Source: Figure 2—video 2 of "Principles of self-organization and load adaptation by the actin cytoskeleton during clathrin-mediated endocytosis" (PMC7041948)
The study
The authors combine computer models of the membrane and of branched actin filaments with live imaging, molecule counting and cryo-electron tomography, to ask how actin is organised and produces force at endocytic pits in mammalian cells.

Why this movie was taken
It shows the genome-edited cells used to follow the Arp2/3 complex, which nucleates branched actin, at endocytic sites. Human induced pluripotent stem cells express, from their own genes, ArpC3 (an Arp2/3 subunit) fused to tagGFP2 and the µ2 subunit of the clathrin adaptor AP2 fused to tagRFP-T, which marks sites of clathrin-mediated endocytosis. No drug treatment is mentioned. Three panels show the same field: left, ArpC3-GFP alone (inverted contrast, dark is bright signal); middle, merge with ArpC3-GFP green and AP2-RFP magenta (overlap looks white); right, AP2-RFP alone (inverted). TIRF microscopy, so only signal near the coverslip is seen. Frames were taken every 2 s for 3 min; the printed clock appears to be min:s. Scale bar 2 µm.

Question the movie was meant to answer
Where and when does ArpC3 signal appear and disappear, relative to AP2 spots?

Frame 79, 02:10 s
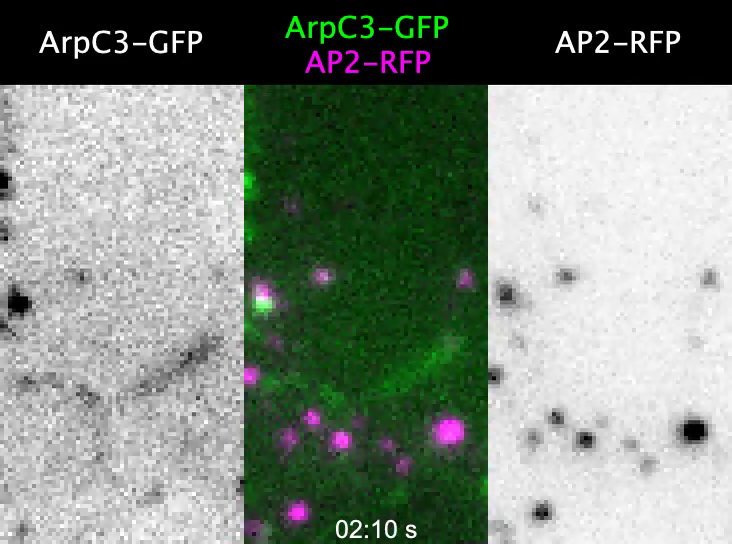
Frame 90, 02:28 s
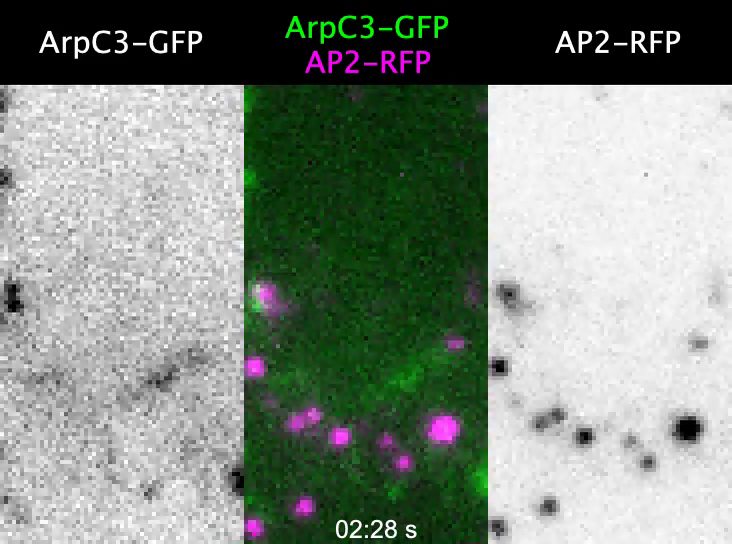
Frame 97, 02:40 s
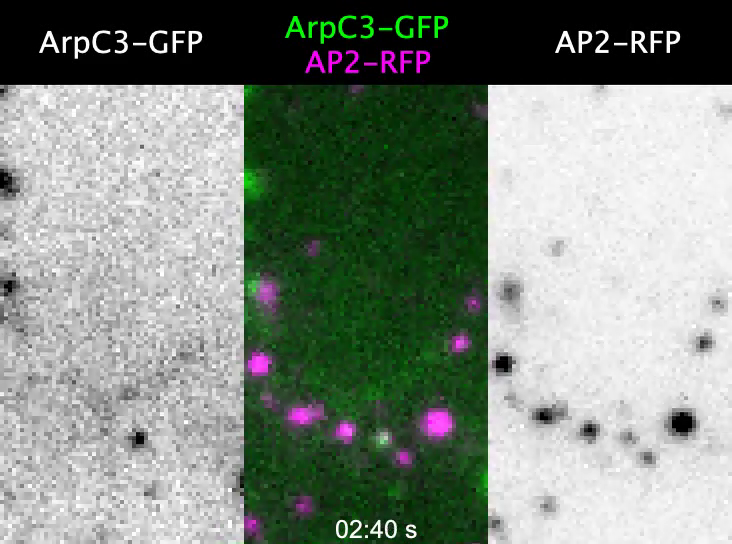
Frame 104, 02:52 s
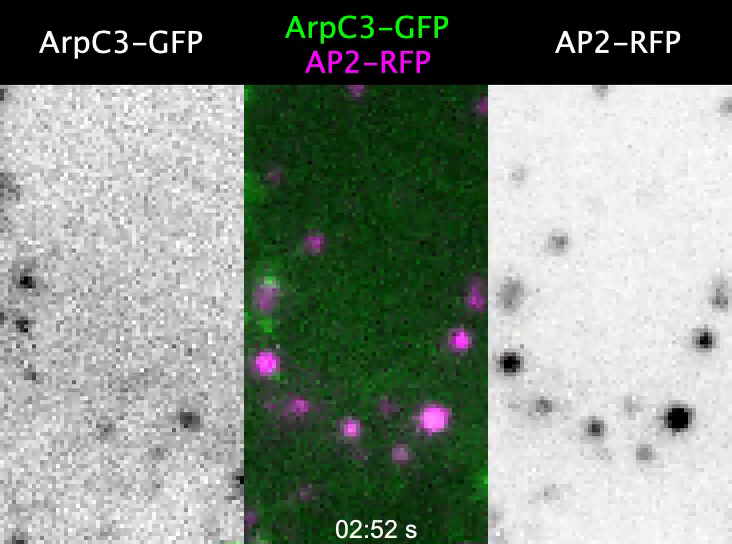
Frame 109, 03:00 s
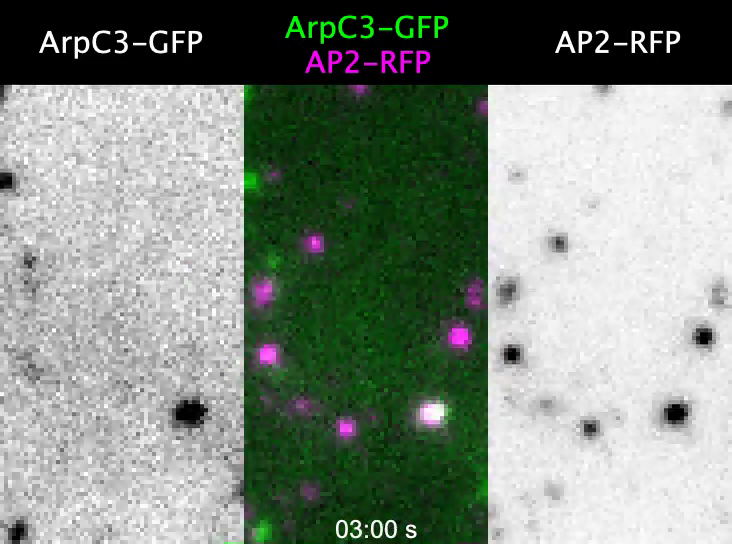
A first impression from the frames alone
AP2 coats become arranged along a curved row around a nearly coat-free zone. Seen: at the start coats are scattered, with bright ones in the upper and middle field. From about 2:04 most coats lie along a U-shaped row about 5 µm across, and the centre and top are almost empty until a new coat grows above mid-field from about 2:34. The AP2-free band lies inside the U. The notes describe the coats singly and miss this pattern. Inference: the cell may exclude or deplete coats from a cortical zone and favour initiation at its border, for example beside a contact, an adhesion or a tension boundary. Chance alignment of about ten spots is a real alternative.

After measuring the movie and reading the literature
Endocytic spots briefly outline a loose U
Late in this one movie the few visible endocytic spots outline a U around an emptier patch, because older central spots finish and are barely replaced for about a minute; tests against random placement are borderline, so chance is the likelier reading and an exclusion zone is not shown.

The U can be seen in this one movie. In frames 75-109 AP2 coats lie along a left arm, a bottom row and a right arm about 5.5 µm across, with few coats inside. Whether it has a biological cause could not be tested: that needs many fields and a membrane, junction or adhesion marker, and no other movie of the paper shows AP2.

It is not a movement of coats into a row. The bottom row held 3-4 coats in the first minute and 5-6 late, and the right arm consists of new coats. Convergence was not significant, though in y it reached p 0.08. The main change is inside: interior detections fell from about 6-7 to 1.3 while the field total stayed at 12-17, then began to recover at 150-162 s.

The interior emptied mostly as expected of normal endocytosis. Of 13 tracks that ended there, 10 showed an ArpC3 rise beyond matched control positions in their last 40 s. Three did not, two of them showing none at all. This fits the paper's own 81% for AP2 events ending in an ArpC3 burst.

The pattern is borderline against random placement. The largest gap at any time is typical of random movies (p 0.50), and the mean late gap gives p 0.14 or 0.07 depending on sampled times. The same late-gap test found planted full exclusion of 2.85 µm radius in 60 of 60 trials and of 2.4 µm in 77%, so partial or smaller exclusion could be missed. Arc counts did not exceed random, but an arc of 8 of 16 coats would be missed nearly half the time. A scan for local loss was too weak to count.

Several results lean the other way. Single-time gap tests reached p 0.005-0.033 at 126-144 s, uncorrected for 11 times. Only 3 of 15 late starts fell in the interior (p 0.04), and the bottom strip had an excess of late starts that stays at p 0.05 after allowing any strip of that height. The interior was drawn after viewing and track hand-overs undercount its starts. I therefore keep about one in four for a local preference.

The Arp2/3 band does not act as an exclusion zone here: detections and starts on or near its mask were at or above expectation. A large lift from TIRF is unlikely, as background did not fall.

The source paper does not report this in the text and figures examined. The nearest opened paper, PMC2731173, describes uncorrelated starts and small hot spots.

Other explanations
1. Local preference for starting along the lower row, or a real coat-poor domain (adhesion, cell border, tension): about 25%. For: strip and interior starts above. Against: 1 field, post-hoc regions, several coats in the centre for the first 90 s, refilling by 150-162 s, no marker.

2. The Arp2/3 band excludes coats: about 5%. For: core clear by eye. Against: detections and starts on or near the mask not depleted.

3. Centre lifted out of TIRF: under 5%. Against: between-spot AP2 background there stays 16-17 and ArpC3 56-62 grey levels with no fall at emptying, and the band is visible. No membrane dye, so a small lift is untested.

4. Coats swept into a row: under 5%. Convergence not significant, though y has p 0.08, and all coats share a mean upward creep of about 6 nm/s.

5. Bleaching, splice, focus: under 2%. Total count steady; duplicates regular.

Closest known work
PMC2731173 (nearest opened; keyword passages): pits at adherent surfaces form at uncorrelated positions or repeatedly at sub-500 nm hot spots. Same topic; no curved rows or micrometre empty zones in passages read. PMC9217951 (keyword passages): same iPSC system, ARPC3 and AP2; lateral coat movement and chance overlap with nearby actin; no placement analysis in passages read. PMC9532848 (keyword passages): states that higher tension lowers initiation density, and cites Ehrlich 2004 on random initiation and Willy 2017 on spatiotemporal heterogeneity. PMC5683759 and PMC5702056 could not be opened, so leads only. PMC4161027 (keyword passages): nothing on placement. PMC5511353, PMC6148028: search results only, adhesive plaques. Left as new: only an unproven minute-long gap in one field.

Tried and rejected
Lift-out (no background fall); sweeping; band as exclusion zone; arc enrichment; large fixed exclusion zone. My first ArpC3 check compared a 23-frame maximum with single-frame controls and only 9 tracks; replaced by matched controls on all 13, where 3 fail. The loss-in-disc scan was too weak to use. Limits: one field, thresholded detections, hand-drawn interior, track hand-overs, null placing coats uniformly and without motion or minimum spacing in the movie-long tests.

